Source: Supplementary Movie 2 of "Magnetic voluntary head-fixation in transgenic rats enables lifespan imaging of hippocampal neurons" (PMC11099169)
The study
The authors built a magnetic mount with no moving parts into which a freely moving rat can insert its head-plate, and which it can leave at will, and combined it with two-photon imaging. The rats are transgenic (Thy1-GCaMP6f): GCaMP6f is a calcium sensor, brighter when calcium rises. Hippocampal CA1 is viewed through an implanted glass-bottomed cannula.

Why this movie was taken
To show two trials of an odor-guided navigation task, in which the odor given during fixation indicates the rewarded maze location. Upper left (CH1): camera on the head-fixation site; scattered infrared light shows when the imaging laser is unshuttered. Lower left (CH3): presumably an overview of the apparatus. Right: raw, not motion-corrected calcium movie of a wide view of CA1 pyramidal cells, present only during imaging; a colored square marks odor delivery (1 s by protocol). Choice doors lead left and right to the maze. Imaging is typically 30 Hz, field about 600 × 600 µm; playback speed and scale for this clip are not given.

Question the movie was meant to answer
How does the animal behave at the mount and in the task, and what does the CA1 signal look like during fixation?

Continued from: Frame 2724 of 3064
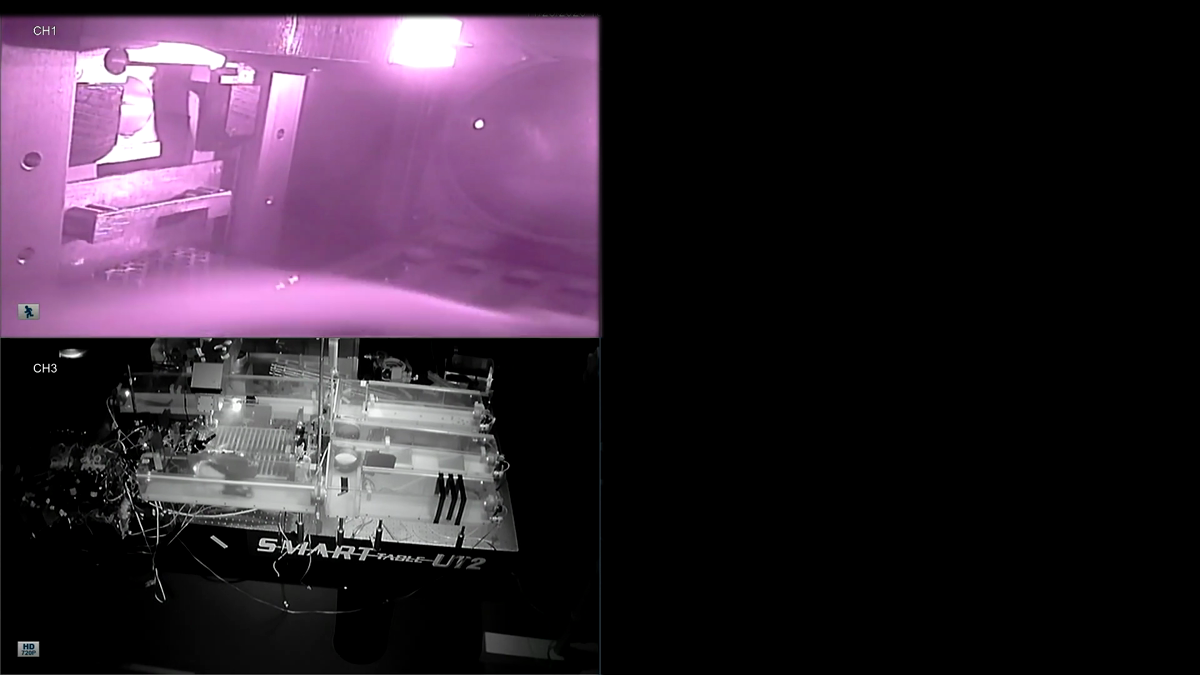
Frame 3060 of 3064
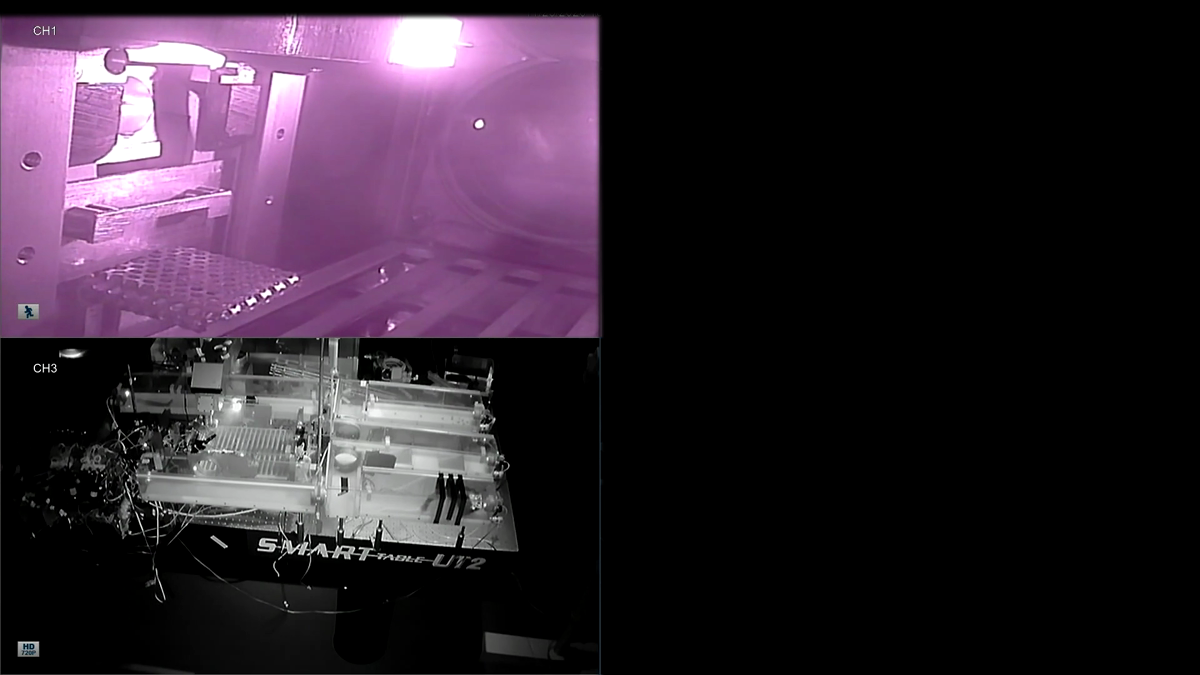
The rat runs its second choice to the end: along the near corridor, past the divider and down the near maze arm, opposite to the first trial. A tapering tail slips past the camera as it goes. The body stretches in a fast run with the dark hood leading, passes behind the dark posts and stops with its head at the arm's end. A bright patch there, probably the implant catching the light, then holds its place to the end of the movie while the tail lies on the other side of the posts, so the head is being kept still.

The quick run and sustained, head-still stop resemble the first trial and again suggest reward-taking, though neither licking nor reward is visible. The two trials pair different odor markers with opposite arms, which fits odor-guided memory, probably involving hippocampal–prefrontal circuits. Spontaneous alternation, which rats show readily, would look the same over two trials. Imaging is off, so CA1 activity during the run and at the arm's end goes unrecorded.

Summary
A trained rat moves between two states: holding its skull still in the magnetic mount, where CA1 can be imaged, and moving freely, where it cannot. Its task is to carry odor information from the first state into a maze choice. Times are frame numbers; if the odor marker (about 60 frames) lasts the protocol's 1 s, there are about 60 frames per second.

The rat docked quickly (1–57), braced a forepaw and kept its head nearly still while its trunk moved. CA1 was imaged for about 210 frames around odor delivery. The rat then eased its head back and pulled free as the doors opened (by 393). It left through the far door, ran down the far arm and stopped at its end (about 600–1370). It returned through the same door (by 1611), the doors closed, and it turned round to face the mount and waited. It docked again (2233–2332), was imaged through a second odor, pulled free as the doors opened (about 2599), left through the near door (2689–2724) and reached the near arm's end by about 2860.

In CA1, Thy1-driven GCaMP6f reported sparse activity in a handful of probable pyramidal cells that brightened at different moments, over a slow field-wide rise of about a tenth without a clear step at odor onset.

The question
The movie answers the behavioral part clearly and the CA1 part only partly. The rat enters and leaves the mount by its own movements. Its eye stays fixed while limbs, trunk and ear skin move. In both trials the doors begin to move 60–66 frames after imaging stops; the head has already begun to ease back and leaves fully within about 30 frames. Different odor markers precede opposite arms. Reward and choice accuracy are not visible, and alternation would look the same over two trials, so correct use of the odor is unproven.

During fixation (91–300 and about 2323–2526), some cells are already bright at the start and fade, others flare during the odor, and others brighten later. The same cells appear in the same places in both fixations, to within a pixel; that fits precise repositioning, but image alignment would look the same, so brain motion cannot be quantified. Two trials cannot establish odor tuning.

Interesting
1. In the second fixation, cells brightened one after another, ending with a soma that rose about threefold late in fixation (2455–2515). This resembles the odor-specific CA1 sequences seen in other work (PMC12588557), but could reflect preparation to leave or chance. I am confident the cells brighten at different times, but not in a sequence. Many trials with varied odors and fixation durations would separate these.

2. After the doors closed (1675–1771), the rat turned round and waited facing the mount for about 200 frames before its second docking. This suggests that docking waits on motivation or on a cue not visible here. The orientation and delay are clear; the cause is not. Varying reward size, thirst and trial-start cues would test it.

3. Release is tied to the doors. In the second trial the head came free early in the door movement, then stayed low near the near door (about 2617–2641) until shortly after the arm stopped. Waiting for the exit is the simplest reading, with deliberation or sniffing possible. Delaying the doors, or opening only one, would show whether the rat waits for the route or for a decision.

